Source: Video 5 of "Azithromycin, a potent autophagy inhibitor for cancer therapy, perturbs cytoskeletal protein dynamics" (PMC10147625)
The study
The authors look for the proteins that the antibiotic azithromycin binds in human cancer cell lines, and test how the drug affects autophagy. Keratin-18 (KRT18, an intermediate filament protein) and α/β-tubulin are among the proteins they study.

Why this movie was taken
It is the vehicle (DMSO) control in a set of three movies; the other two show cells given a microtubule drug, paclitaxel or vinorelbine. The cells are A549 human lung cancer cells stably expressing GFP-tagged KRT18, which labels keratin filaments. Filming began 24 h after DMSO was added. Confocal microscopy, one image every 5 min for 3 h. Single panel, one field of view, shown in greyscale (white = GFP-KRT18). A clock in minutes is printed at top left, running from 0.0 to 180.0 min; the red and grey vertical bar at the left edge appears to be a time progress bar. There is no second marker for nuclei, microtubules or cell membrane. No scale bar is visible and the scale is not stated.

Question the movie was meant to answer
How do keratin-18 filaments behave over 3 h in control cells, for comparison with cells treated with microtubule drugs?

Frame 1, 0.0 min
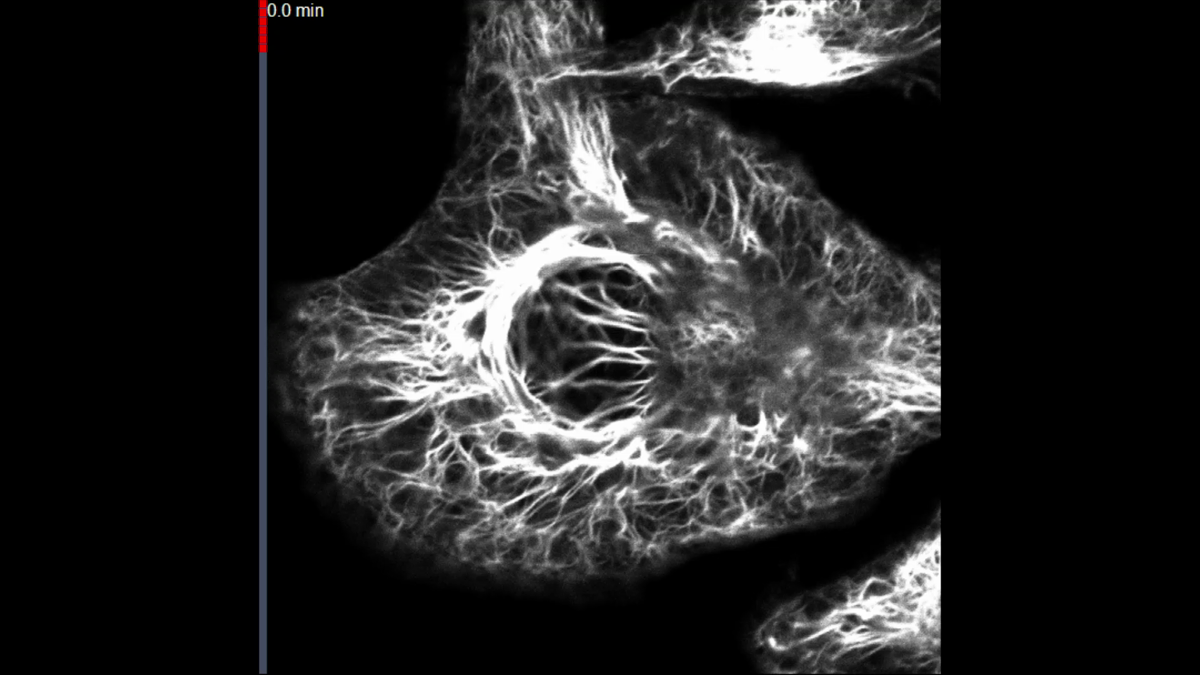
Keratin-18 pairs with a type II keratin, mainly keratin-8, to build the intermediate filaments that give these A549 cells mechanical toughness and hold the nucleus in place. Work in other epithelial cells shows that the network is constantly renewed: short filaments form near the cell edge, join the network and drift inward, then bundle around the nucleus or release soluble subunits. Keratin filaments have no polarity and carry no motors along themselves, so their movement and layout depend on actin, microtubules and linkers such as plectin. Microtubule drugs could therefore disturb them, and this DMSO movie shows how much they remodel without such drugs.

The central cell is well spread and has an intact network, with none of the keratin aggregates or rounding expected in mitosis. Thick bundles form a cage around a round, keratin-poor space that is almost certainly the nucleus, and finer strands cross it, probably over or under its surface. From the cage, cables branch into a fine mesh that thins toward the margin. Beside the nucleus, a hazy zone has few resolved filaments; it could hold soluble keratin, organelles such as the Golgi, or filaments out of focus. Neighbouring cells also carry dense networks. A single frame cannot show turnover or flow.

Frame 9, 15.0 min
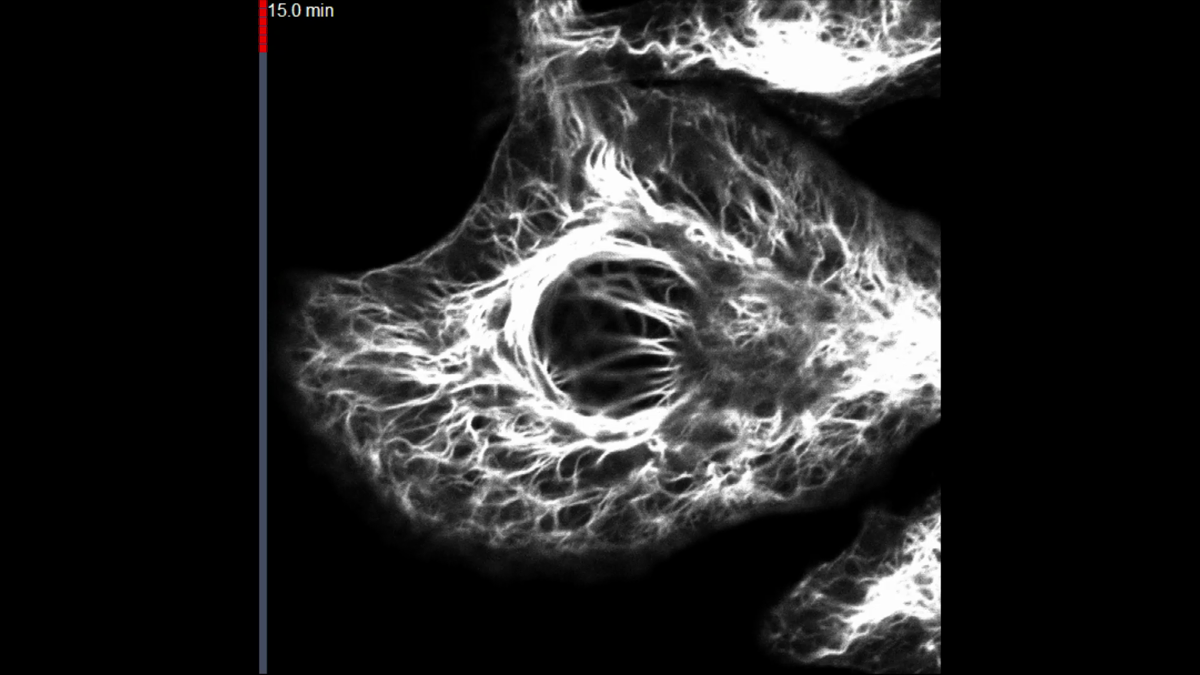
The cell is moving its nucleus, and the keratin cage travels with it. The nucleus shifts by about a sixth of its width toward the hazy zone, while the opposite cell margin barely moves, so stage drift alone cannot explain it. The same strands still cross the nucleus but turn by a few degrees, and a small mesh in the hazy zone moves along. This fits a cage physically tied to the nucleus. In other cells nesprin-3 on the nuclear envelope binds the linker plectin [PMC3296292], but keratinocytes lacking plectin keep their cage [PMC4805305], so other ties or simple enclosure may also hold it. The force probably comes from actomyosin or microtubule motors, neither labelled here.

The cell is also changing shape: its broad lower margin draws inward and the arm toward the upper neighbour narrows. The thick bundle in that arm holds its length at first, then looks shorter and curved by 15 min, suggesting lost tension, a pull inward or a tilt out of focus.

The peripheral mesh rearranges within minutes but never breaks up. Keratin brightness beyond the hazy zone rises, falls and rises again, so focus or cell thickness could explain it as well as accumulation.

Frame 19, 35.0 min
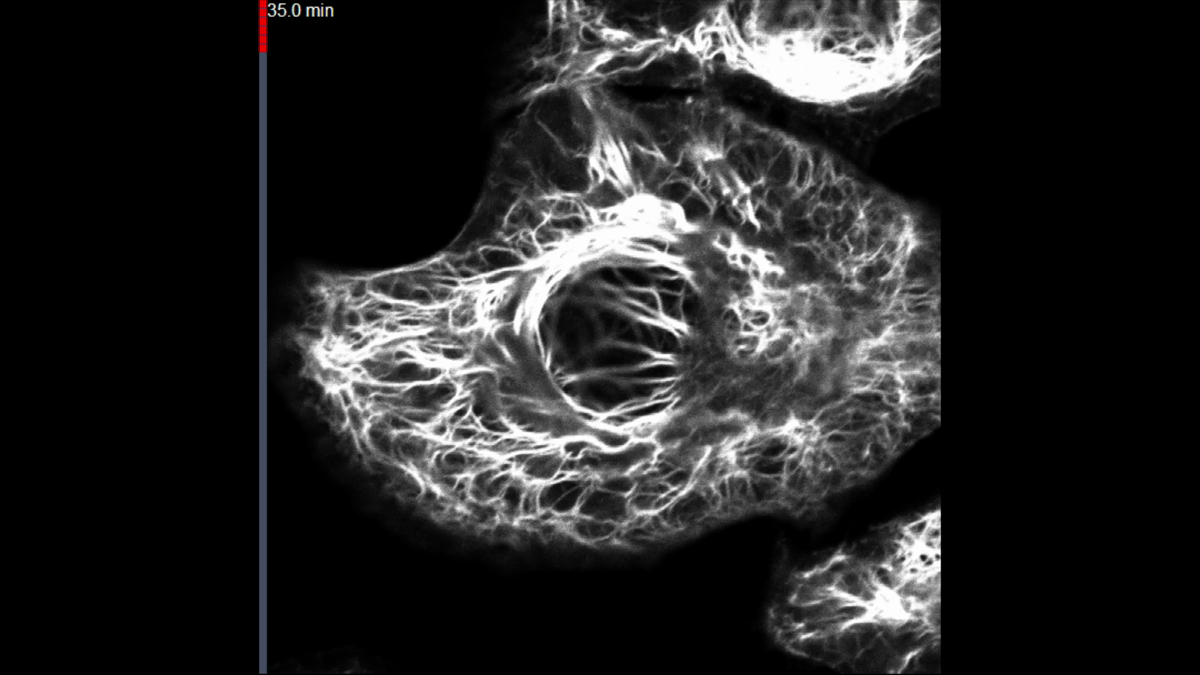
The cell is reshaping the keratin cage. Its nucleus has almost stopped travelling, but the cage and the same crossing strands turn together by about 5°, the tip-facing side moving toward the upper neighbour. On the nucleus's trailing, lower side, the thick cage bundles thin and separate, and a hazy gap opens between nucleus and outer mesh. On the side facing the upper neighbour, keratin compacts into a dense knot. Bundles have probably slid or been pulled around the nucleus, though some disassembly or a shift out of focus could contribute.

The bundle from this knot toward the neighbour straightens by 25 min, then looks shorter and frayed. This suggests it is pulled taut again, so the slack seen at 15 min was temporary. A slit beside that contact widens, hinting that the cells are partly separating.

In the hazy zone, the small mesh dims at 20 min, then thickens into loops and approaches the strand above it, consistent with bundling or filament addition. Keratin beyond it dims at 20 min, brightens and dims again by 35, favouring focus or cell thickness over accumulation.

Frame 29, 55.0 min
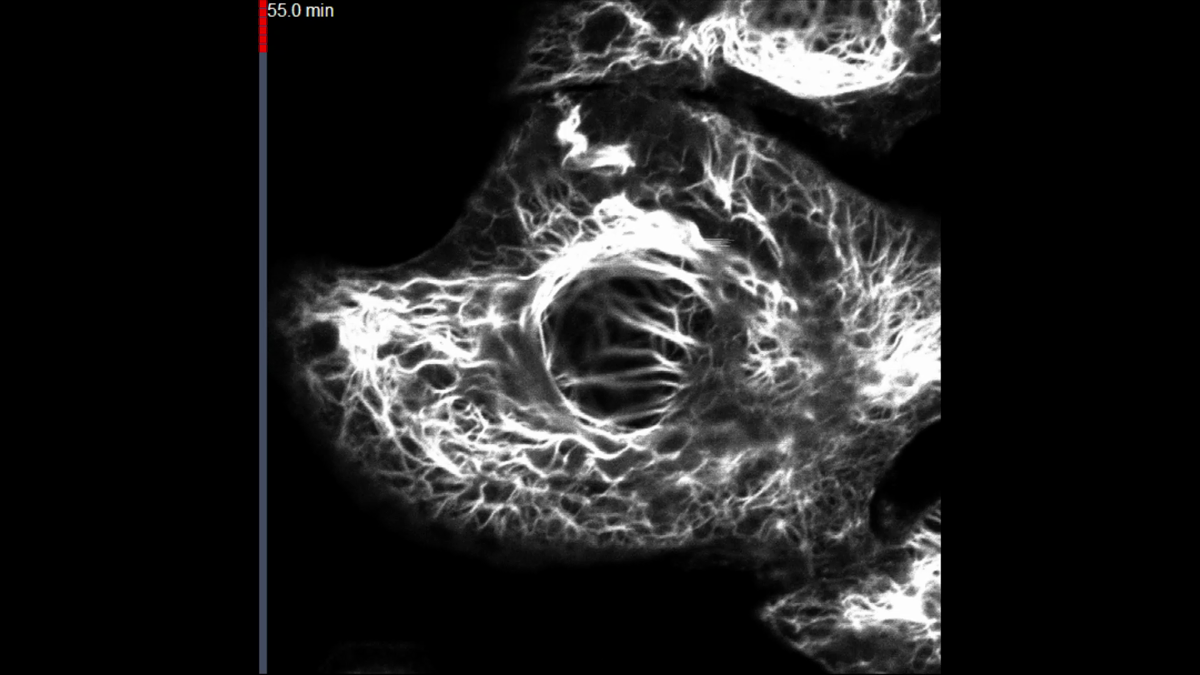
The cell has lost its keratin tether toward the upper neighbour. Between 35 and 40 min the frayed bundle parts into two pieces; the inner one draws back and merges into the compact keratin of the cage, while the outer one stays near the contact and folds into a zigzag by 55 min. Rapid separation followed by buckling suggests a stretched bundle that snapped or was severed and lost tension, although its middle could have left the focal plane. The slit now crosses the old contact site, supporting partial separation.

On the opposite side, the cell spreads toward the lower neighbour, closing most of the gap with a fine keratin mesh. Keratin beyond the hazy zone brightens from 40 min and stays bright, with radiating filaments, but it is no brighter than its peaks before 30 min, so focus or cell thickness still explains it as well as accumulation. At the far tip, filaments also gather into a denser band set back from the edge, probably by inward pulling. The nucleus barely travels; the cage and crossing strands turn a few more degrees in the same sense, so the cage holds together despite this remodelling.

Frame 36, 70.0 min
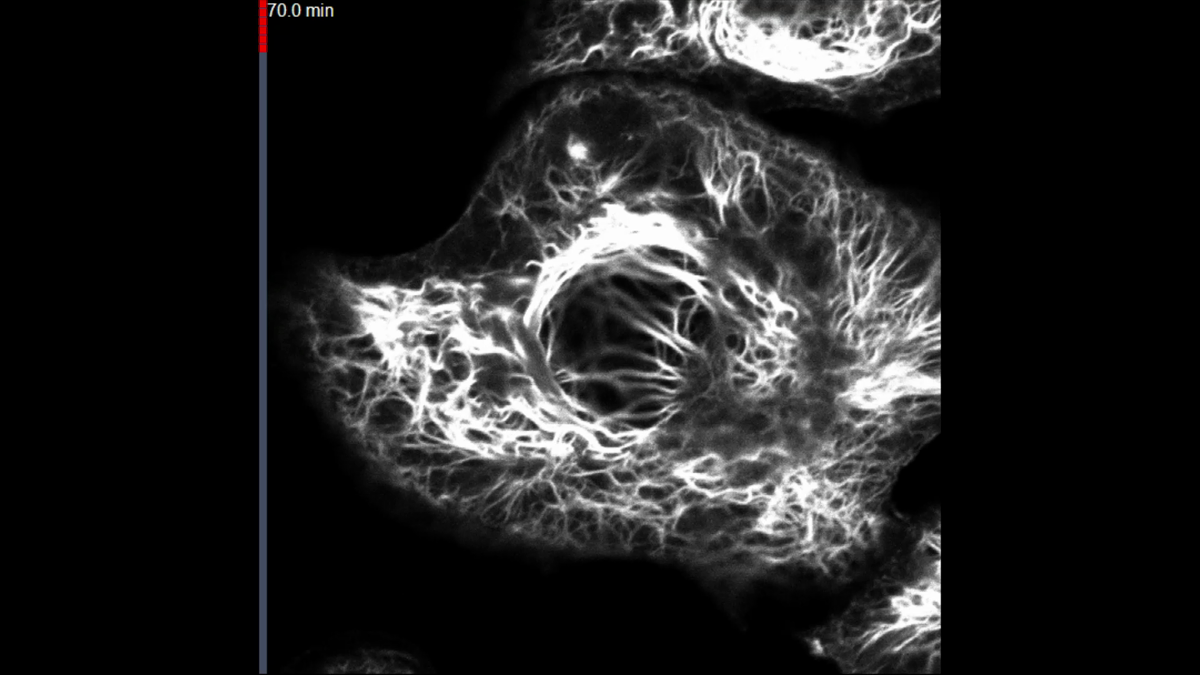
The cell pulls its keratin inward on the tip side while spreading on the opposite side. At the far tip, the dense band moves toward the nucleus, but the outer edge retreats little. The straight cables linking tip to cage become short and wavy, and thick, curled bundles gather below the nucleus, leaving finer filaments outside. Wavy bundles suggest lost tension or compression, perhaps from actomyosin-driven inward flow.

Toward the lower neighbour, the mesh advances as that neighbour's tip withdraws, so the gap persists; a faint edge beyond the mesh suggests protrusion leads keratin. The mesh looks fine at 65 min and coarse at 70, so a focus change may add to its apparent thickening. The snapped tether's outer remnant shrinks to a compact dot, through coiling, disassembly or tilting, and the margin there becomes rounded beside a complete slit.

Keratin beyond the hazy zone dims at 65 min and only partly recovers, with no steady rise. The nucleus stays in place, but its cage and crossing strands are not still: they keep turning together and have now rotated about 15–20° since the start. A turn shared by strands and cage suggests that the nucleus rotates with them, though it is unlabelled.

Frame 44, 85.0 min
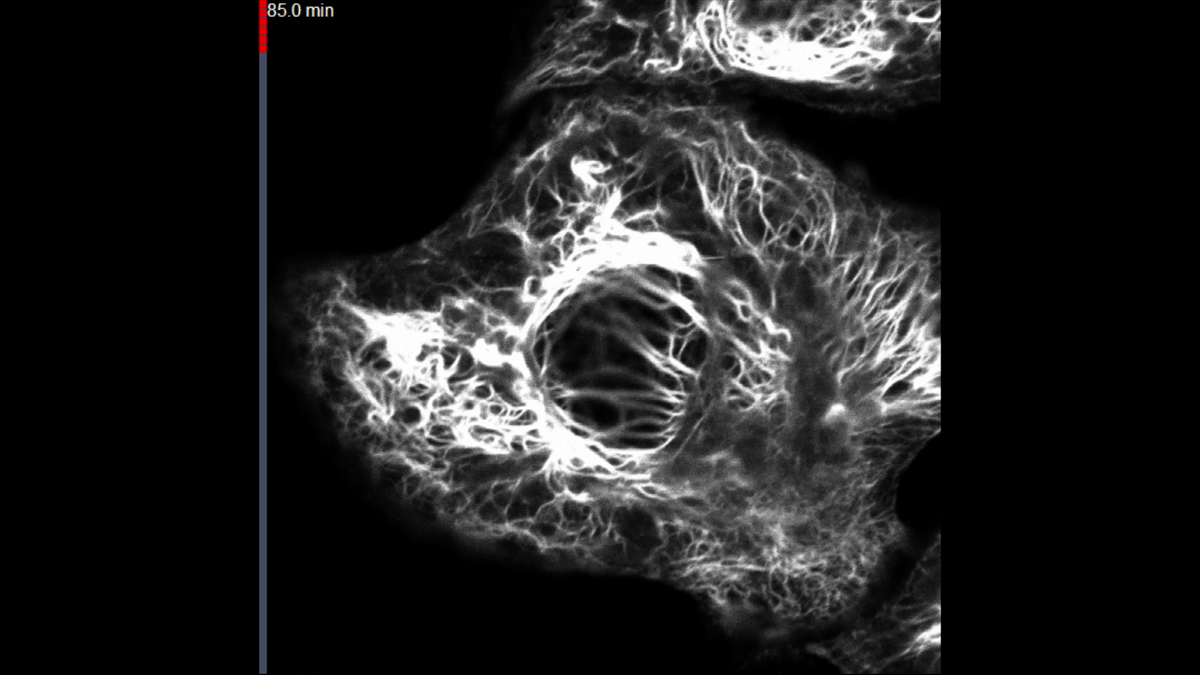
The cell is gathering its tip-side keratin against the nuclear cage. The hazy gap left there since 35 min closes by 80 min as thick curled bundles meet the cage, and those below the nucleus converge into a dense knot that holds at 85 min. This strengthens the case for inward movement and bundling, probably actomyosin-driven. The nucleus shifts by about an eighth of its width toward the lower side with its crossing strands and the small mesh, and the slow turn of the cage continues.

Toward the lower neighbour, the cell keeps spreading. Coarse bundles there stay bright until 80 min, then give way to fine, looped filaments reaching farther out by 85 min. The switch takes one interval, resembles the fine mesh seen at 65 min and comes with dimming of the adjacent hazy zone, so a change of focal level explains it better than loosening of bundles.

The tether's outer remnant opens from a dot into a hooked bundle, so coiling or tilting explains its earlier shrinkage better than disassembly. It drifts inward only as far as the nucleus moves, so it does not yet approach the cage. Beyond the hazy zone, the thick bundle brightens at 80 min, then nearly vanishes, another change too abrupt to read as accumulation.

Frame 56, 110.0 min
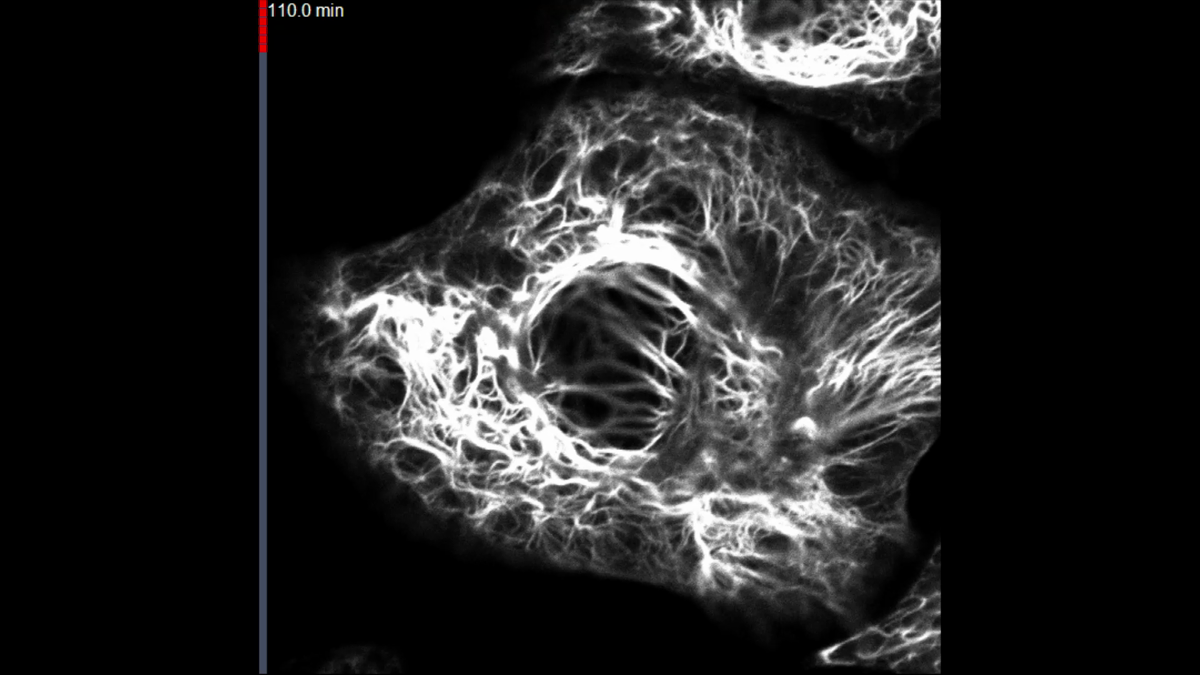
The cell keeps drawing peripheral keratin inward. The tether's outer remnant, a hooked bundle at 85 min, moves about a quarter of a nuclear width toward the cage by 105 min and now lies among the strands feeding it, while the cage there barely moves. This directed transport fits actin-driven inward flow, though elastic retraction of a released bundle could add to it. Beyond the hazy zone, filaments line up into long cables, and a bright cap of keratin next to them moves about a fifth of a nuclear width toward the nucleus. The cap could be a curled bundle end or keratin partly enclosing a rounded organelle.

Toward the lower neighbour, the mesh turns coarse at 90 min, fine at 95, then stays coarse from 100; such switching again points to changes in focal level. The coarse bundles join the tip-side network in a belt below the nucleus. Spreading has stalled, and the mesh by the concave margin clears to a few straight, probably tensed strands.

The knot below the nucleus opens into separate bundles, so that gathering is reversible. The crossing strands persist and their turning pauses, about 20° from where they began.

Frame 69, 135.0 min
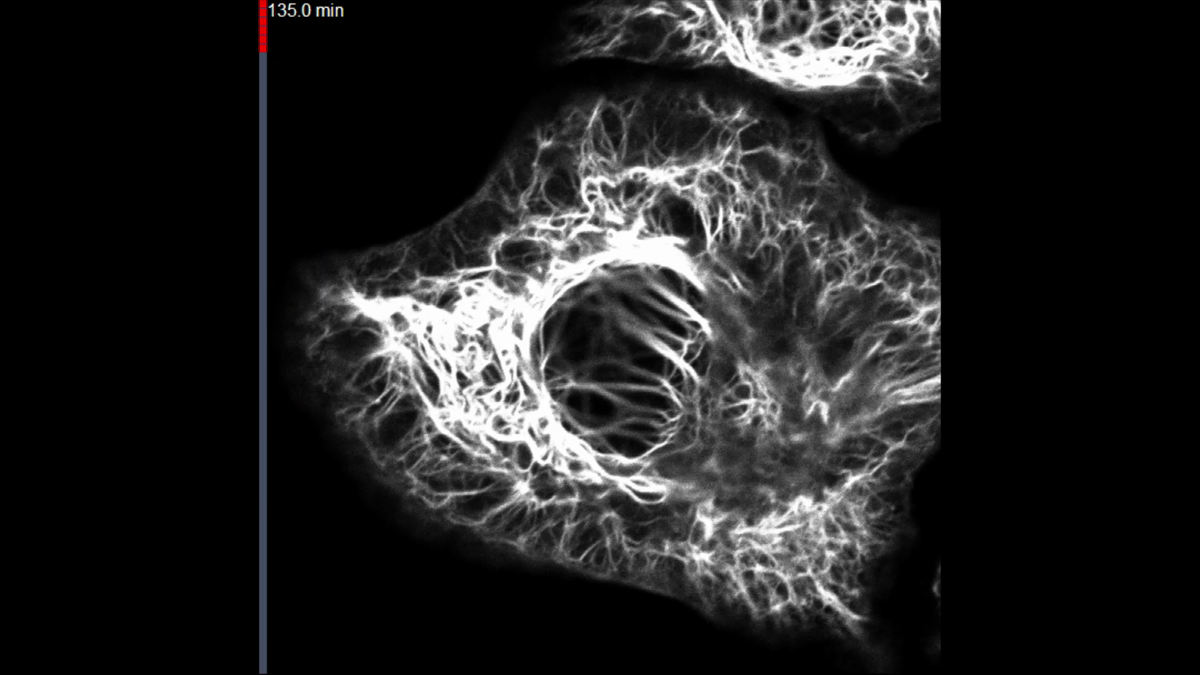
The cell parts the keratin belt below its nucleus. The belt runs unbroken into the mesh facing the lower neighbour through 125 min; by 130 the cage side ends in a hairpin loop, still there at 135, while a hazy, filament-poor gap opens beyond it. A break within five minutes, as with the tether, suggests release of tension and recoil, though part of the belt may have left focus.

On the tip side, thick bundles pack tightly against the cage and leave fine, roughly radial strands outside, supporting continued inward bundling. Toward the upper neighbour, the mesh condenses between 115 and 120 min into a new arc of bundles, which persists and begins to drift toward the cage. The concave margin refills with mesh and a cable as the lower neighbour withdraws from view.

The small mesh in the hazy zone rounds into an open basket at 120 min, and the bright cap joins a cable, favouring a curled bundle end over an organelle shell. Basket, cap and cables all dim at 125 with the surrounding haze, so focus is the likely reason; the cables partly return, and a smaller hooked fragment appears where the cap had been nearby. The nucleus shifts slightly toward the hazy zone, with its crossing strands intact.

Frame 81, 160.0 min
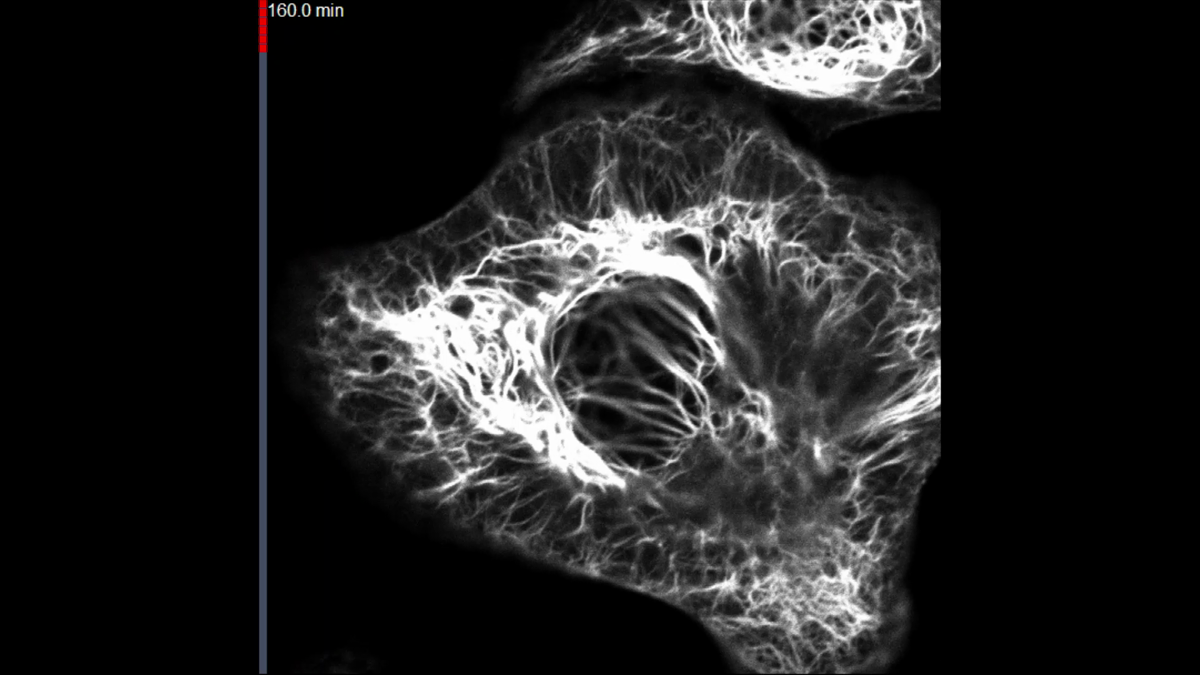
The cell draws its keratin into a tighter ring around the nucleus while spreading outward. The arc of bundles facing the upper neighbour moves inward by about a third of a nuclear width, fastest between 145 and 155 min, and by 160 lies almost against the cage, leaving fine, roughly radial strands between it and the nearly still margin. The tip-side bundles also pull in, and the belt's hairpin is absorbed by about 150 min into a compact bundle beside the cage. A margin that holds while bundles move argues against whole-cell contraction. Actin-driven flow fits, but so does retraction of the network: keratinocytes treated with an actin inhibitor also pull keratin inward and leave straight radial filaments anchored at the edge [PMC7924876].

Toward the lower neighbour's former position, a faint protrusion appears at about 150 min and fine keratin mesh fills it by 160. In gastric carcinoma cells too, keratin is the last cytoskeletal system to enter new lamellae [PMC3459943]. The upper neighbour also extends a keratin-filled arm along the slit, without rejoining.

The small mesh again forms a rounded basket at 140–145 min, then collapses toward the nucleus, which drifts slightly toward the hazy zone and lower side. Its cage and crossing strands resume turning, reaching about 30° in all.

